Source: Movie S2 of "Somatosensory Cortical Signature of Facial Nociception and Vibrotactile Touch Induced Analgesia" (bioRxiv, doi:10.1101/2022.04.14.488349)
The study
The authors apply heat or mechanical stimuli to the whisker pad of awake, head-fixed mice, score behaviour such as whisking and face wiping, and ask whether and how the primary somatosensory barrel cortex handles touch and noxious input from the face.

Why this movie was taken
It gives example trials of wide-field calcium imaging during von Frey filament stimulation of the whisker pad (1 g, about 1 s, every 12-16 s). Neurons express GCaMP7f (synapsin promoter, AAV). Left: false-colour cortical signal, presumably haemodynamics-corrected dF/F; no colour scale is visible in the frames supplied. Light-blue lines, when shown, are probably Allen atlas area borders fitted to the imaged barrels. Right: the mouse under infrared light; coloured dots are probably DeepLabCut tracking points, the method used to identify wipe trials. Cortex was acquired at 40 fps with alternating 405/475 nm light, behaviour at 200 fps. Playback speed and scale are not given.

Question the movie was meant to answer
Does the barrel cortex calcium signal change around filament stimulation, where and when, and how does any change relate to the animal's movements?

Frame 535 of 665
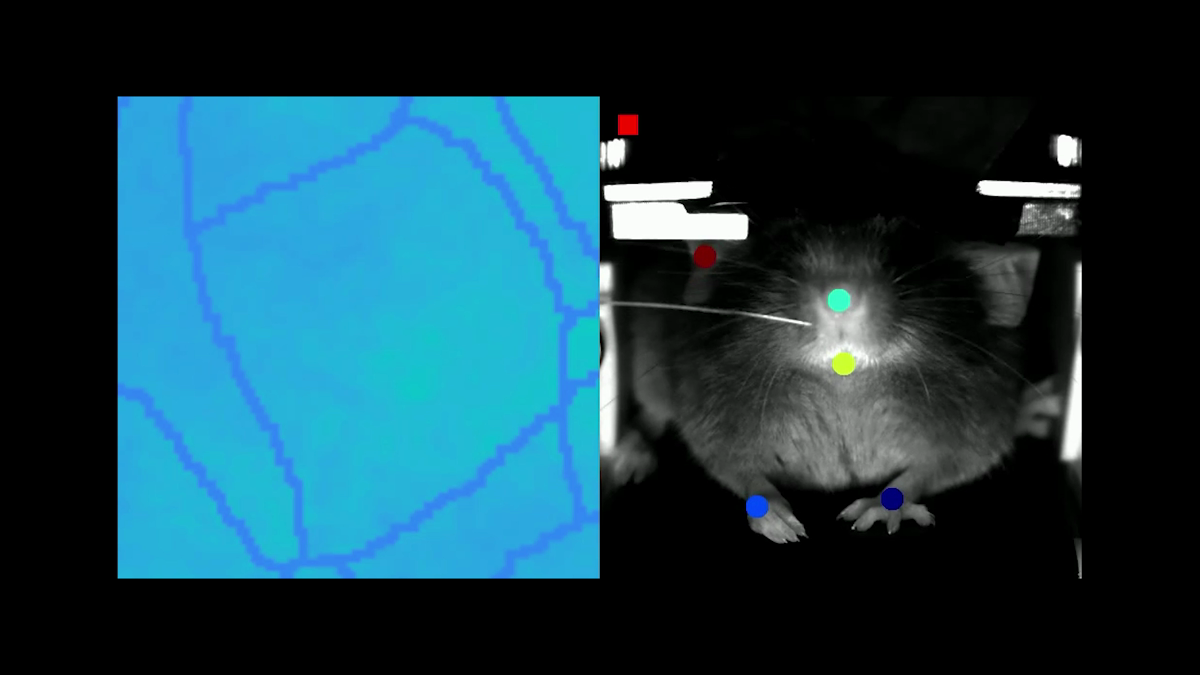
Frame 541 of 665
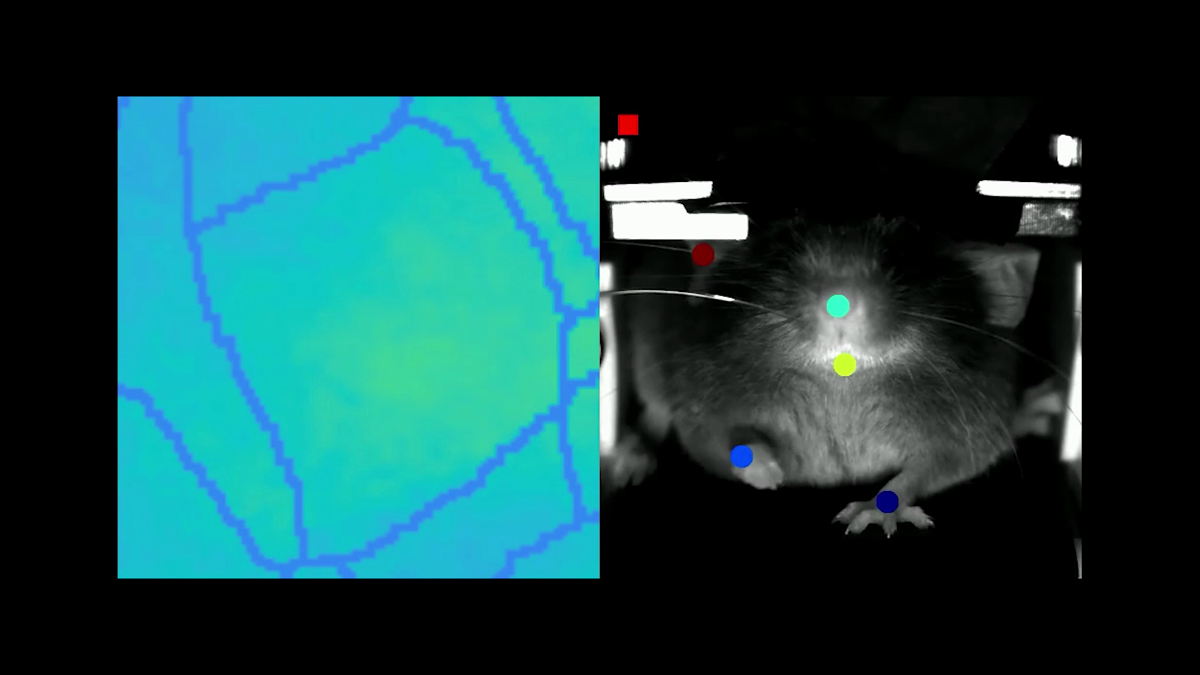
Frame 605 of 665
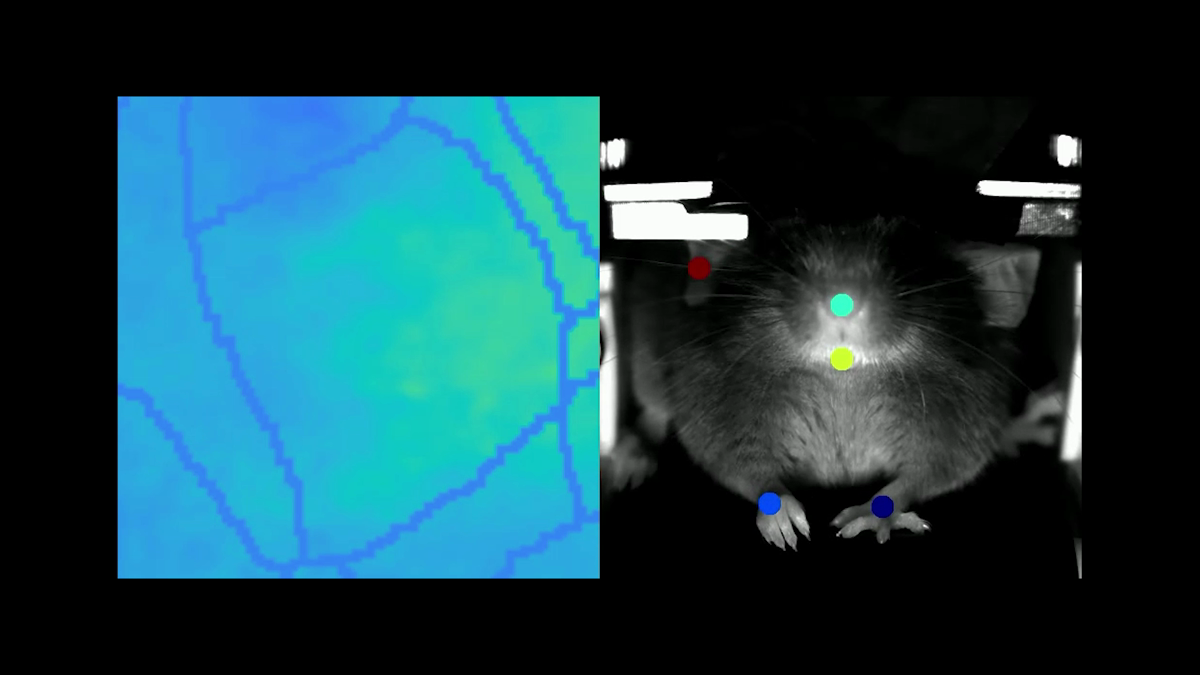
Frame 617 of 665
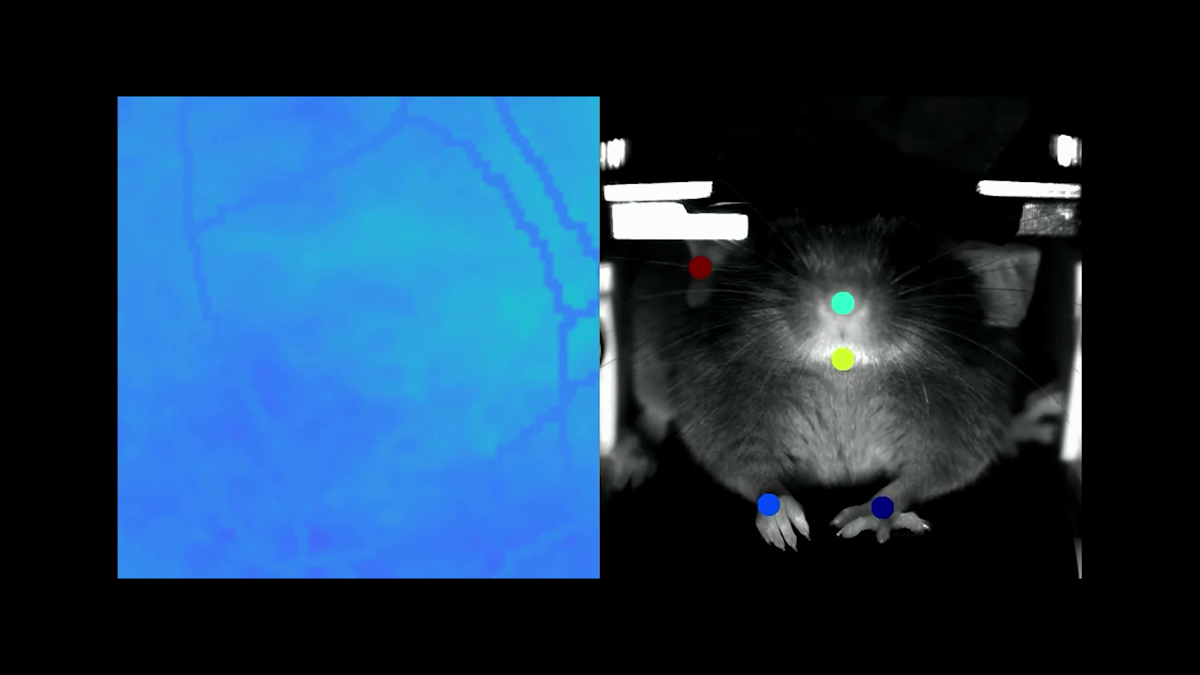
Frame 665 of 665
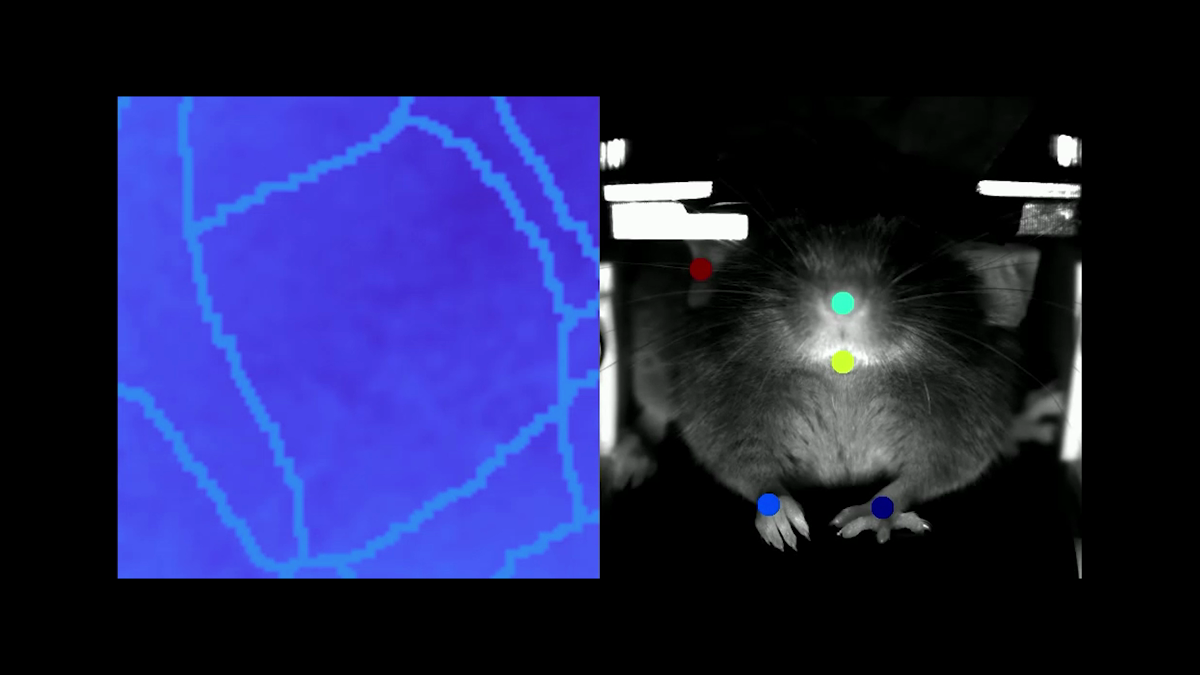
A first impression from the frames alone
Cortical activity tracks whether a stroke hits the filament, not whether the paw is moving. Seen: in trial 3 the first two strokes pass under the mouth and leave the filament bowed on the pad. GCaMP7f signal in the inner field falls from about 566 to 583, although paw movement and skin pressure both continue. It rises again (599) after the stroke that coincides with filament release. In trial 2 the signal climbs most steeply after the stroke that pushes the filament (369 to 385). Inference: barrel cortex may be gated or adapted during self-made strokes and re-excited by whisker deflection or filament release. An alternative is that it reports the outcome of the action. Established: movement-related sensory gating and adaptation to steady pressure both occur in somatosensory pathways.

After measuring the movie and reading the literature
Cortical rebound fits filament removal, not stroke success
In one of three trials activity in a mouse's whisker-touch cortex dipped and rose again during face wiping, but the paper's averages show a second rise at a similar time even without wiping, so the rise more likely goes with removal of the filament than with a successful paw stroke, which three trials cannot prove.

A mouse whose whisker pad is pressed by a stiff filament wipes at it. The first reader saw barrel cortex activity sag in trial 3 during two strokes that left the filament in place, then rise with the stroke that freed it, and proposed that cortex tracks the stroke's success.

The sag is in the pixels. Recovered from the false colours, the inner barrel signal falls from 40.8 to 37.2 levels (frames 559-579) and returns to 41.2 at 595 in nearly every pixel. It occurs in 1 of 3 trials, extends beyond barrel cortex, and is no larger than changes seen before stimuli. The strokes are broadly as described.

The proposed rule fails on its own terms. Trial 2 contains a missed stroke, and the signal rises across it at 17 levels/s, against 12 across the hit in trial 1. Activity rises after the filament leaves the pad in 3 of 3 trials, but faster than before in only 2. Simple gating by strokes also fits only 1 of 3 trials. And in trial 3 the filament loses its bow 1.29 s after the stimulus marker, the same time at which it springs free of the arm in trial 1 with no stroke under way. The decisive "hit" may therefore be the filament being withdrawn; the holder is out of view, so this is inference.

The authors' averages over five mice are more informative. Wiping trials show a peak, a sag and a second peak near 1.4 s. Trials without wiping also show a second bump near 1.4 s, clear in S1 but not in motor areas. No stroke, successful or not, can explain that bump. In this movie the filament is being pulled out at about 1.3-1.5 s in all three trials. Mouse S1 paw recordings show responses at the start and end of skin indentation with little between.

My preferred account is contact response, decay, then response to filament removal, with wiping adding signal. It is not proven. Trials 1 and 2 show no upturn at final withdrawal, though the filament had already left the pad; trial 3 begins to rise one kept frame before visible release; and the averaged bump starts at about 1.2 s, at or slightly before the release seen here.

The paper already plots the sag and second peak and credits the peak to wiping. What remains is modest: the no-wipe bump suggests wiping is not the whole cause. Aligning all existing trials separately to contact, each stroke and filament departure would decide it.

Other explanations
Likelihoods are for the main cause of the trial 3 dip and rebound.
1. Signal reports whether a stroke hits: 0.04. For: rises after displacing strokes in 3 of 3 trials, faster than before in 2 of 3. Against: equal rise across the missed stroke of trial 2; second bump without wipes; the trial 3 hit may be filament withdrawal.
2. Gating by self-made strokes: 0.06. For: the trial 3 fall begins with the first full stroke. Against: no fall during strokes in 2 of 3 trials; wiping averages stay above no-wipe ones.
3. Touch of face and whiskers by the paw (authors' reading): 0.12. For: wiping prolongs the S1 signal; the trial 3 upturn starts as the paw goes up. Against: no-wipe bump; two earlier strokes in that trial came with a fall.
4. Spontaneous or wide cortical fluctuation, or imperfect haemodynamic correction: 0.16. For: size within pre-stimulus range, 1 of 3 trials, extends beyond barrel cortex. Against: a similar shape survives averaging over 5 mice.
5. Splice or colour artefact: 0.02. Against: no splice within 475-665; hue agrees.

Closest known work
Nearest: source preprint 10.1101/2022.04.14.488349 (opened): same experiment; sag and second peak averaged and credited to wiping. Left over: the no-wipe bump near filament removal, visible in its figures but not discussed in what I read.
PMC9289451 (opened by keyword): mouse S1 units respond at skin indentation onset and offset, rarely between. Same: ON/OFF shape. Differs: paw skin, spikes, no wiping.
PMC11405846 (opened by keyword): barrel cortex responses fall over a sequence of whisker touches, partly because later touches are weaker. Differs: active whisker touch, spikes.
PMC9243138 (opened by keyword): 10 g von Frey and heat on the whisker pad, barrel versus dysgranular S1; response peaks when the filament bends. Differs: multiunit recordings, whiskers removed; no wipe alignment in passages read.

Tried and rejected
Splice or display artefact: boundaries, duplicate frames and hue checked; none explains the dip. Misses lower the signal: 1 of 2 trials with misses, rejected as a rule. Event alignment: pad departure speeds the rise in 2 of 3 trials; final withdrawal is followed by a slower or falling signal in 3 of 3, expected partly from the general decline, so it does not support a whisker-sweep response. Spatial specificity: modest medial/inner rebound only; colour-scale steps and border lines contaminate the maps. An automatic filament count was spoiled by paw and body movement, so events were read from frames. Nine searches found no study aligning cortex to hit and missed wipes; not proof of absence.

